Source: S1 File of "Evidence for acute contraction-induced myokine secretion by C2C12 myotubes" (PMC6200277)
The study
The authors stimulate C2C12 myotubes (mouse muscle cell line, differentiated for about five days) with electric pulses and ask whether, and by what trigger, the cells release signalling proteins (myokines) such as IL-6 into the medium.

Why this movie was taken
It checks what the inhibitors used in the release experiments do to stimulated myotubes. The conditions are DMSO (solvent control), BTS (a myosin ATPase inhibitor) and EGTA (a calcium chelator, 10 mM). BTS is given as 50 µM in the methods but 50 mM in the caption. Cells are loaded with Fluo-8, a calcium indicator dye (green, brighter when calcium rises). Phase contrast (grey) shows the cells and any movement; fluorescence was recorded in the same area. The file opens in phase contrast and ends in fluorescence, so views appear to follow one another; the order of the conditions is not stated. Pulses were 1 Hz in the release experiments; pulse settings, frame interval and scale for this movie are not given.

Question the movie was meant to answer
In each condition, do the myotubes move and does their calcium signal change when electric pulses are applied?

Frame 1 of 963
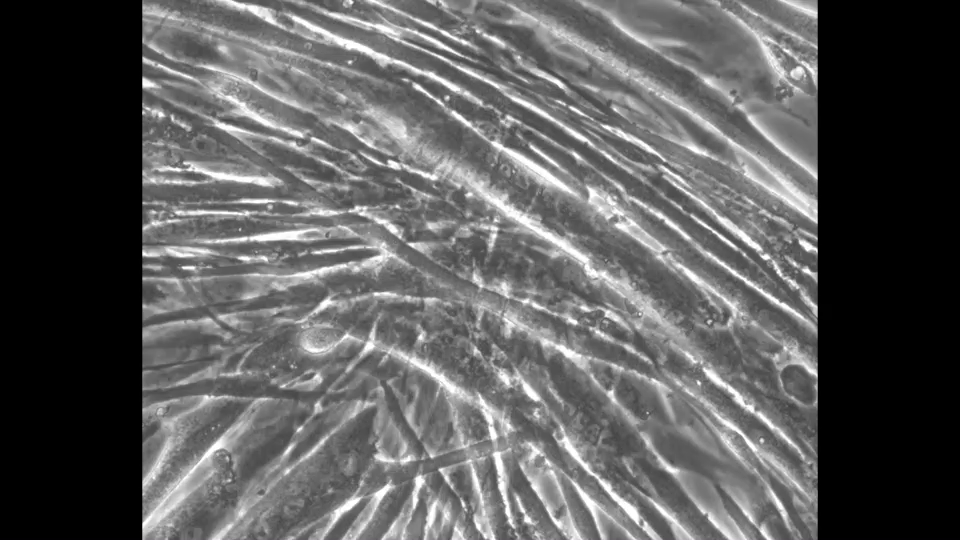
C2C12 myoblasts have fused here into a dense sheet of myotubes, long cells that lie in parallel bundles, with bundles of different orientation converging and crossing near the centre of the field. The flatter, thinly spread areas between them are probably unfused myoblasts, and the few rounded bodies are probably loosely attached or dying cells.

In differentiated muscle cells generally, an electric pulse depolarises the membrane, and voltage sensors in it open ryanodine receptors on the sarcoplasmic reticulum. The released calcium binds troponin, myosin pulls on actin, and SERCA pumps then return calcium to the store so the cell relaxes. The inhibitors should cut this chain at different points. BTS blocks the myosin ATPase, so calcium could still rise without force. EGTA removes extracellular calcium, which skeletal-type release does not strictly need beat by beat, though 10 mM may still disturb excitability, store refilling and adhesion. Comparing movement with Fluo-8 signal can therefore separate calcium from contraction as the trigger for IL-6 release.

At this moment the myotubes are intact, spread and attached, with smooth continuous borders and no widespread rounding or detachment. Sarcomere striations are not clearly resolved, so their contractile maturity remains open. A single phase-contrast frame cannot show whether they are twitching, and it reports nothing about calcium.

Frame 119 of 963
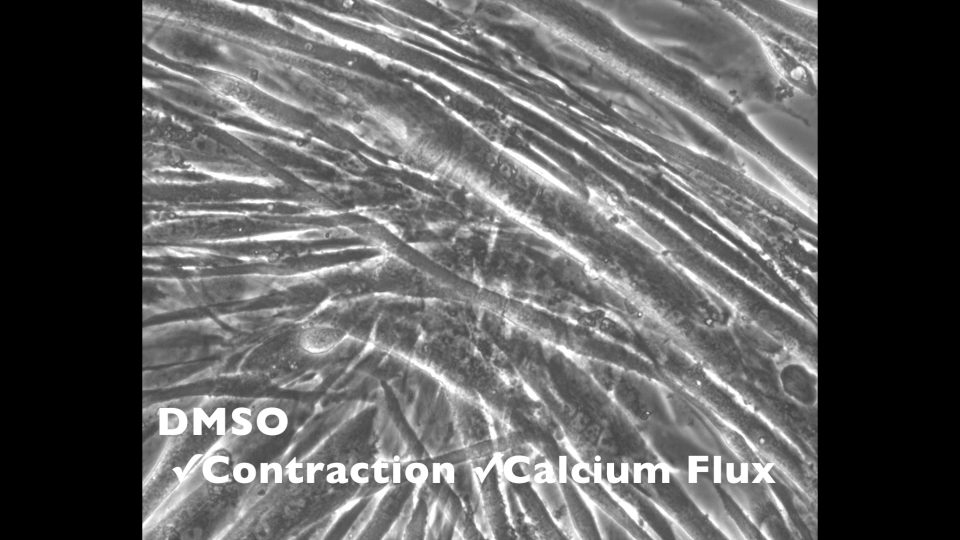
These solvent-control myotubes twitch rhythmically, which bears out the on-screen DMSO label marking contraction as present. Four brief shortenings begin near frames 10, 42, 72 and 106, about 32 frames apart. Each one pulls the broad central myotube, the upper-edge myotube, the bundle beside it and the fan of lower myotubes abruptly out of place, and they return to their starting outlines within about 12 frames. The movement is small, only about the width of the fine granules on the cells, so it is easy to miss between still frames.

The abrupt start and slower return suit a muscle twitch: cross-bridges pull while calcium is high, then detach as SERCA lowers it, and the attached cells recoil elastically. Widely separated myotubes move together while the spindle-shaped cell at upper left and many thinner cells barely shift. That rules out stage drift, and a shared electric pulse is the likeliest pacer, although pulses are unmarked.

Full recovery between twitches argues against contracture, detachment or gross damage. Calcium flux is still only a label, because phase contrast does not report Fluo-8.

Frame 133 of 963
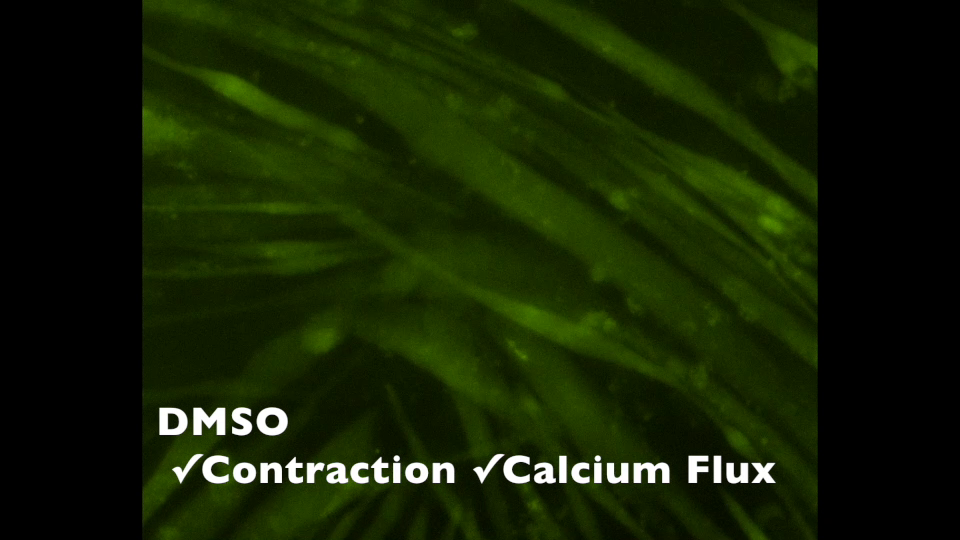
The broad central myotube and the one along the upper edge, both of which twitched in phase contrast, are clearing cytosolic calcium after a release. Now that the view reports Fluo-8, both start bright along their visible length and lose about a third of that signal by the current frame. A compact cell or bulge beside the crossing myotube also starts very bright, loses about half its signal and fades almost into its surroundings.

The loss is selective: the spindle-shaped cell at upper left, which hardly moved earlier, stays constant, and the paired bright bodies at the right keep most of their signal. Uniform bleaching or a lamp change would dim all the cells in proportion, so falling calcium fits better. In skeletal muscle generally, SERCA pumps such calcium back into the sarcoplasmic reticulum.

This begins to support the calcium-flux label, but the rise was not seen, so a link to a pulse is unproven. The earlier twitches moved the cells so little that this dimmer, softer view cannot show whether they also shorten here.

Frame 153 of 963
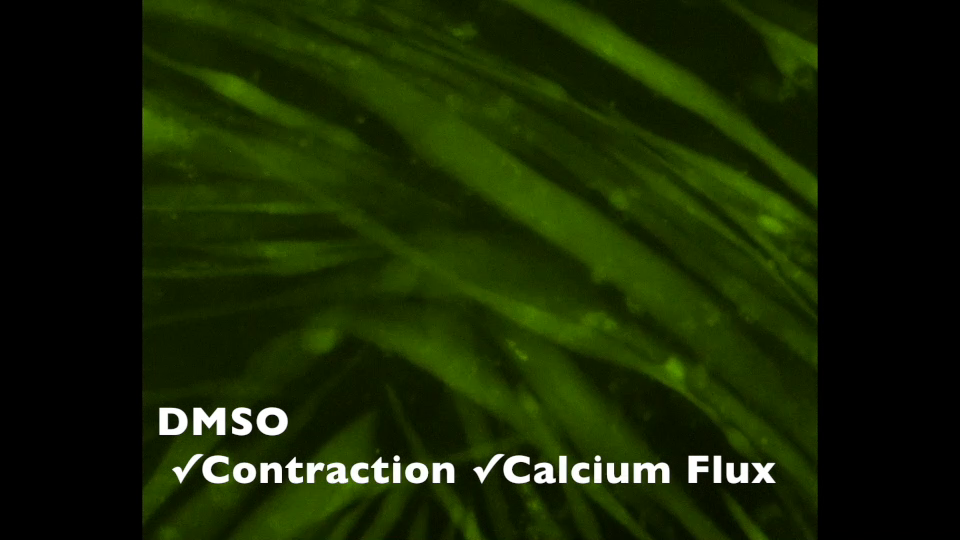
Several myotubes release calcium together, completing the sequence suggested earlier. Fluo-8 stays low, with little further decline, in the broad central myotube and the upper-edge myotube, then jumps by over 40% along their visible lengths in the last few frames. The compact body beside the crossing myotube doubles its signal, and the middle of the crossing myotube and the lower myotubes brighten too. This recovery rules out bleaching as the main cause of the earlier dimming.

The spindle-shaped cell at upper left does not join in, so a brighter lamp is excluded. The paired bodies at the right gain no more than the fibres around them, so that small rise may come from those fibres. Near-simultaneous rises in separate myotubes fit a shared electric pulse, probably opening ryanodine receptors along each fibre, whereas a wave spreading slowly between cells should show an order. The silent cell may be less mature or inexcitable.

The fibres that now raise calcium are largely those that twitched in phase contrast, and the silent spindle cell hardly moved. Calcium release is therefore very probably what drives the twitch, although the two were recorded one after the other. Pulse timing is not marked, so synchronous spontaneous activity remains possible.

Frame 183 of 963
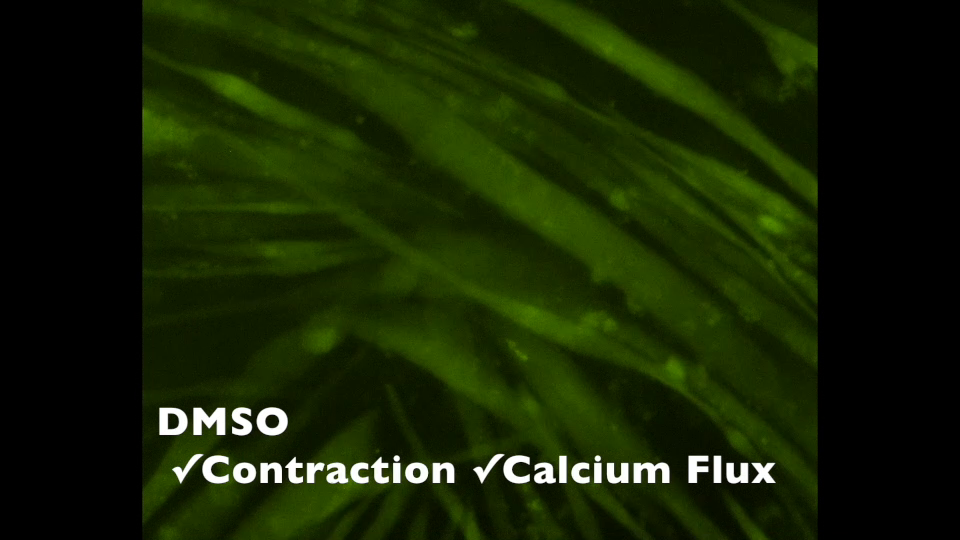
The same myotubes complete a calcium transient and start another. Fluo-8 falls in the broad central and upper-edge myotubes over about the first half of the interval and stays low. It then rises again along both in the current frame, about 30 frames after the previous rise and close to the spacing of the twitches in phase contrast. The compact body beside the crossing myotube dims and relights with them.

This fast rise and slower decay suit channel-mediated release, probably through ryanodine receptors, followed by SERCA uptake and calcium buffering, though dye kinetics may prolong the fall. Recovery between rises shows that calcium is not simply accumulating, and the refilled response suggests the store still holds releasable calcium. Regular, shared timing strengthens the case for electrical pacing, but without pulse marks or a frame interval I cannot assign 1 Hz.

The upper-left spindle cell stays steady throughout, while the middle of the crossing myotube follows the cycle weakly, changing by about a tenth. The compact body brightens and dims in place, so its flashing is a calcium signal rather than a cell moving into view.

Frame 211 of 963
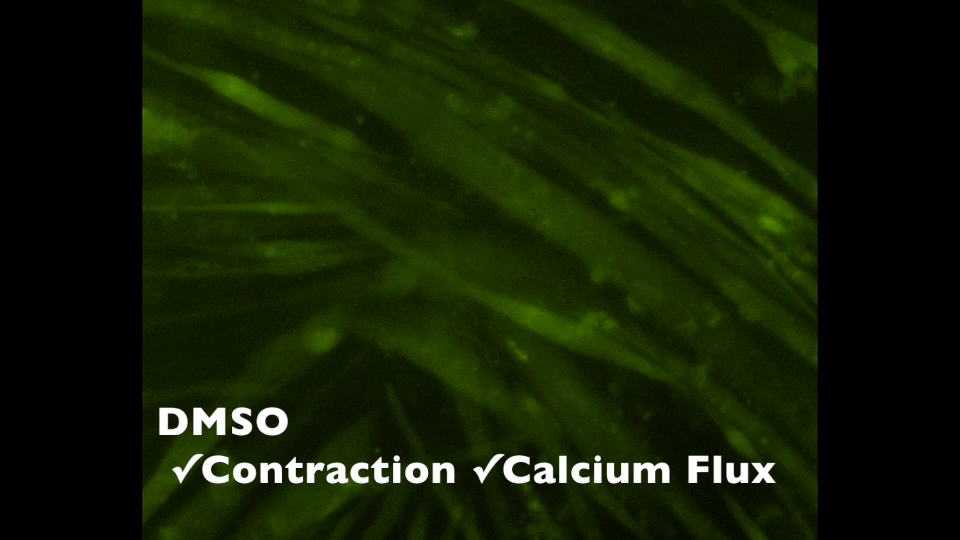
The responding myotubes relax back toward low cytosolic calcium, and this time the decline is seen in full. Fluo-8 climbs slightly further in the broad central and upper-edge myotubes over the first few frames, drops most steeply about ten frames after the rise began, then tails off slowly to the current frame. A fast-then-slow decay would fit calcium binding to buffers and SERCA uptake, with slower emptying of those buffers and the dye, though the frames cannot separate these. The twitches in phase contrast also relaxed by about this stage of their cycle, as expected if force ends once calcium is removed.

The compact body beside the crossing myotube goes dark sooner than the broad myotube, so it probably clears calcium faster.

The upper-left spindle cell again holds steady, and the middle of the crossing myotube falls only slightly, so responsiveness differs consistently between neighbours. No new rise has begun about 28 frames after the last, which still allows regular pacing if the next is about due.

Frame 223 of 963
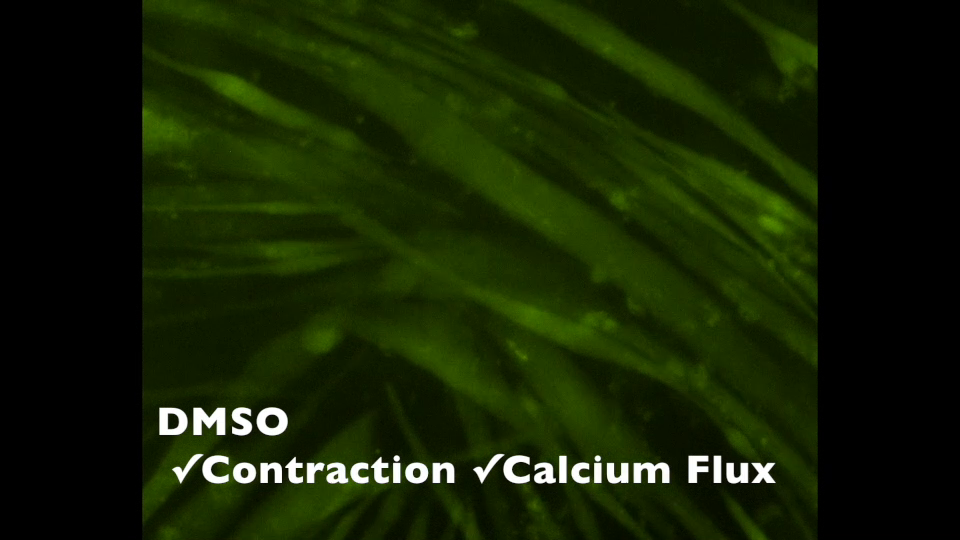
The responding myotubes release calcium once more, on schedule. Fluo-8 begins to rise in the broad central and upper-edge myotubes just after the previous frame, about 30 frames after the last onset. It pauses at less than half its usual height, reaches the full level about six frames later and falls sharply by the current frame.

The two steps look like two releases but are probably one. Each recorded image is held for about five movie frames, so an image that straddles the pulse averages resting and raised calcium and comes out intermediate. The previous transient showed the same step in milder form, and in all three the steep fall comes about ten frames after onset. A true second release should have prolonged the high phase, and it did not. The cells therefore keep regular, twitch-like pacing, and the unchanged full height suggests that the store refills between releases.

The compact body beside the crossing myotube follows the same two steps and again loses its signal before the broad myotube has dimmed fully.

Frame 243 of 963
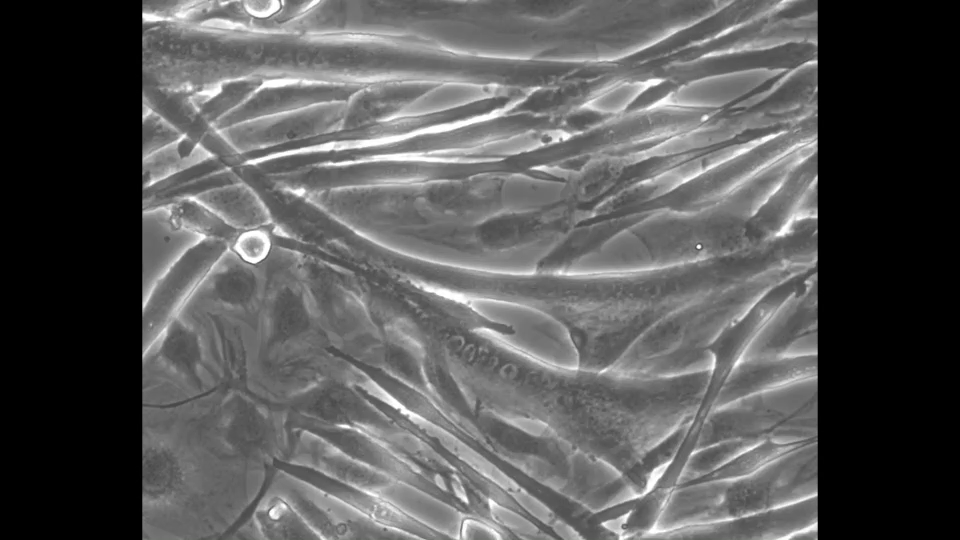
The solvent-control myotubes finish lowering their cytosolic calcium: Fluo-8 fades slowly in the broad central and upper-edge myotubes after the last release, with no new rise before the sequence ends. Signal returns to the same low level as after the earlier transients, which fits continued SERCA uptake and slow unloading of buffers and dye. The upper-left spindle cell stays comparatively bright. The quiet stretch is slightly shorter than the usual 30-frame spacing, so it fits regular pacing, with the next rise only just due.

The movie then cuts to different myotubes in phase contrast, probably the next condition, but no label yet says BTS or EGTA. These cells are also well fused: the broad central myotube carries a row of round profiles, probably aligned nuclei, typical of young myotubes. A large flat cell beside them is probably unfused. Most myotubes remain spread and attached, although some taper to free-looking ends. One frame cannot show whether they contract, and the change of field is not a drug response.

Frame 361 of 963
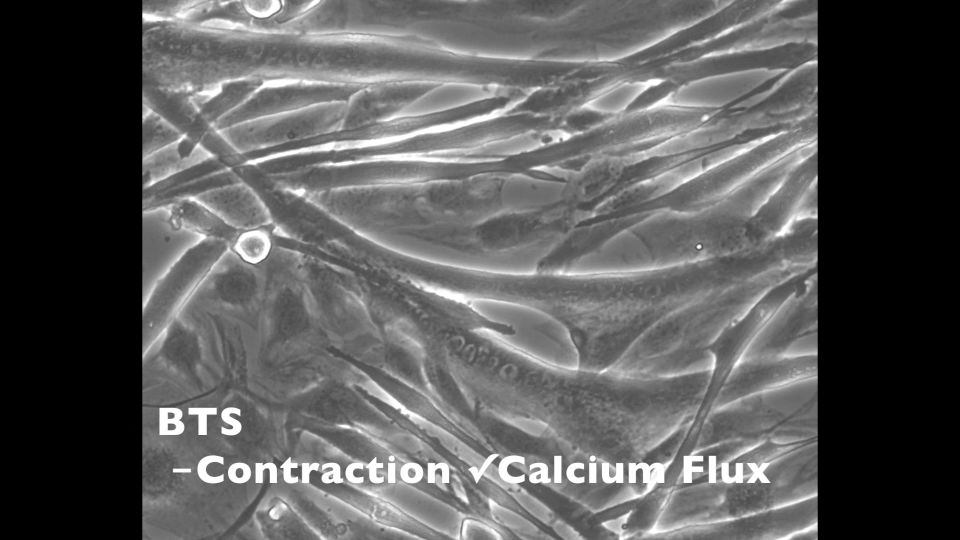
The myotubes no longer twitch: the label now identifies the condition as BTS, with contraction absent and calcium flux present. That confirms my guess that this was the next condition. The broad myotube with its row of probable nuclei, the myotubes crossing it and the tapered ends beside the flat cell keep their outlines throughout, with no shortening or recoil. The stretch is long enough for more than three of the solvent control's 32-frame twitches, and any rhythmic shift here is less than a tenth of theirs.

This fits BTS's known action in skeletal muscle: it hinders phosphate release from myosin and weakens its grip on actin, so calcium can still expose binding sites without cross-bridges making force. The solvent control did move visibly, so this stillness is real evidence of lost contraction. It does not yet show the cause, because pulses are unmarked and cells that are not excited would look the same.

The intact borders argue against gross toxicity or detachment as the reason for stillness. Calcium flux remains the authors' verdict until Fluo-8 is shown.

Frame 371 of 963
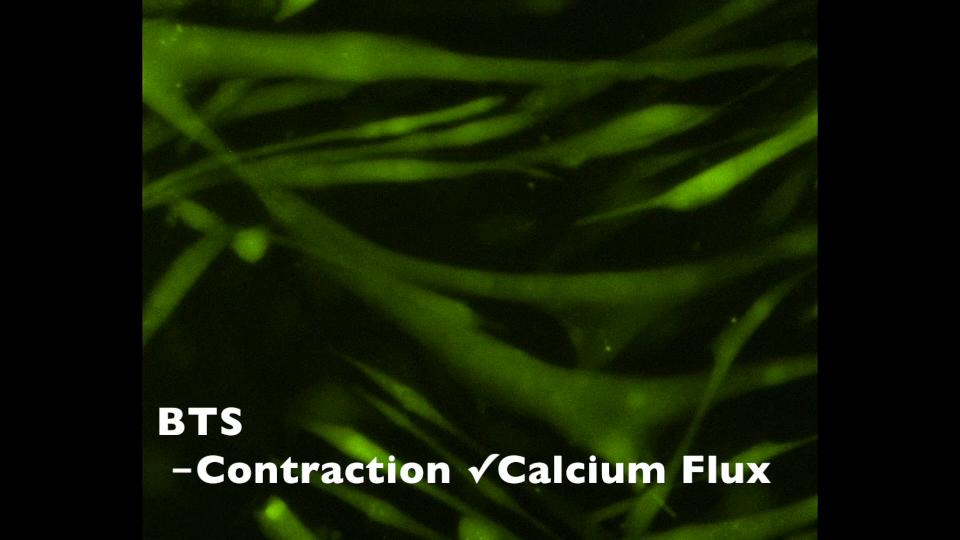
The BTS-treated myotubes are probably clearing cytosolic calcium after a release that began before this view opened. Fluo-8 starts high in the broad upper myotube, the myotube crossing diagonally beneath it and the broad central one with the row of probable nuclei, then falls in all three within about eight frames. The rounded cell and several slender myotubes nearby dim much less, so bleaching or a lamp change alone is an unlikely cause.

This is the behaviour expected if BTS acts downstream of calcium: ryanodine receptors and SERCA pumps should still work while myosin is inhibited. The rise has not been seen yet, so pulse-evoked release under BTS is still unproven.

The fading myotubes are among those that stayed still in phase contrast, whereas in the solvent control the fibres that cycled calcium also twitched. That begins to separate calcium from force, with the two recorded one after the other. The flat, probably unfused cell stays almost dark, perhaps because it is thin or holds little dye or calcium.

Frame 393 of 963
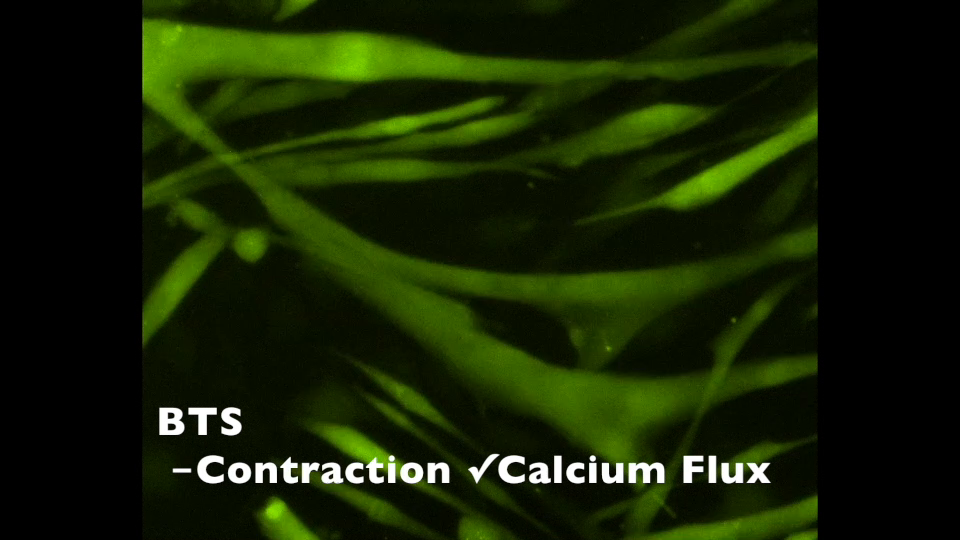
The BTS-treated myotubes now release calcium together, supplying the rise missing from the previous note. Fluo-8 drifts down to a low level in the broad upper, diagonal and central myotubes, then jumps along their visible lengths within the last four frames or so. The short myotube below the rounded cell joins them, while the rounded cell and some slender myotubes barely change, so a brighter lamp is unlikely.

A shared, abrupt rise fits a pulse opening ryanodine receptors in each fibre, though no pulse is marked. The strongest signal, in the swelling of the upper myotube, may reflect greater thickness or clustered nuclei rather than more release.

These responsive myotubes include those that stayed motionless in phase contrast, so the cells can be excited and their stillness is not explained by dead or silent fibres. In the solvent control, similar transients went with visible twitches. This is good evidence that BTS uncouples calcium from force, probably by holding myosin weakly bound, although movement and calcium were not recorded at the same moment. In mouse diaphragm, BTS also shrank nerve-evoked muscle action potentials (PMC5130989), but here excitation still reaches the store.

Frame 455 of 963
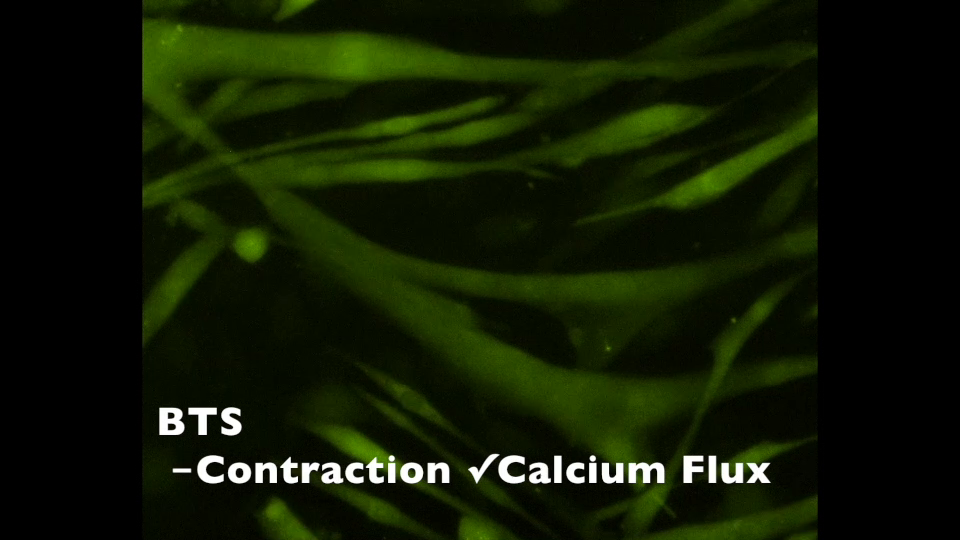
The BTS-treated myotubes cycle calcium repeatedly. Fluo-8 falls in the broad upper, diagonal and central myotubes, rises again together about 30 frames after the previous rise, falls once more, and is just turning up in the current frame. This matches the spacing of both twitches and calcium rises in the solvent control, so a shared electrical pacer is likely, though pulses remain unmarked. Release and refilling therefore continue with myosin inhibited.

As the cytosol dims, round spots along the central myotube, probably nuclei, stand out briefly: they stay high for a few frames while the cytosol around them is already falling. Nuclear calcium may clear later because it must leave through nuclear pores to reach SERCA, although dye can also behave differently there.

The tapered myotube at the right edge also cycles, but after the first rise it peaks a few frames later than the large ones and dims more slowly, perhaps reflecting immature release or slower clearance. Not all slender cells are silent, then, although some beside it, like the rounded cell, stay nearly steady. The soft Fluo-8 view would not show movements as small as the control twitches, so the case for uncoupled force still rests on the stillness in phase contrast.

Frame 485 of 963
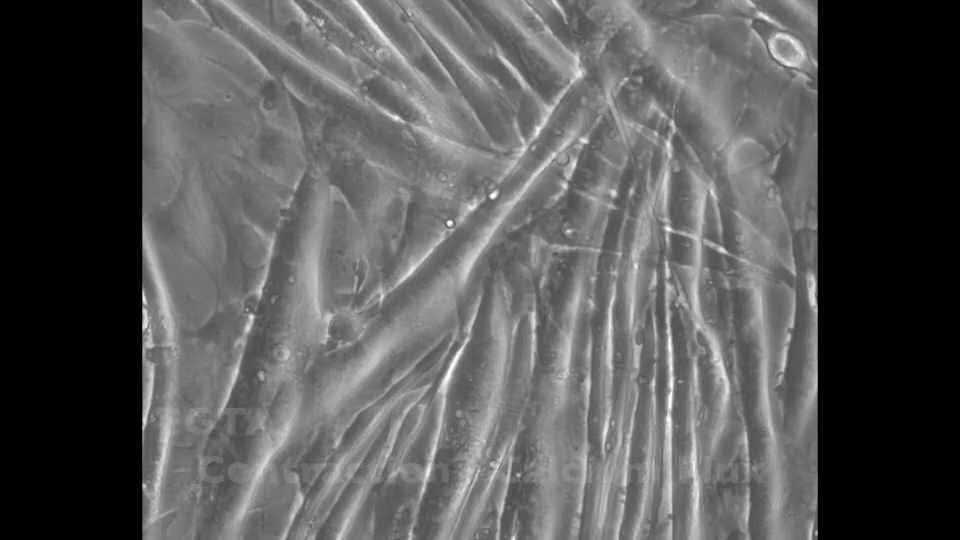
The BTS-treated myotubes complete one last calcium transient before their sequence ends. Fluo-8 peaks within about four frames in the upper and central myotubes, then declines, with probable nuclei again standing out along the central one. The tapered myotube at the right edge brightens at about the same time but dims more slowly, so slower clearance now looks likelier than the late release I suggested. The rise comes about 30 frames after the last, so calcium keeps the pace of the control twitches while myosin is blocked.

The movie then cuts to a new field of myotubes, in phase contrast, with a faint label reading EGTA and contraction absent; the calcium verdict is not yet legible. Integrins do not strictly need calcium but cadherins do, so 10 mM EGTA could loosen cell–cell contacts. Yet these bundles remain mostly elongated and attached, with only a few rounded cells. The thin strands crossing between bundles could be fine processes or retraction fibres. One frame cannot test twitching.

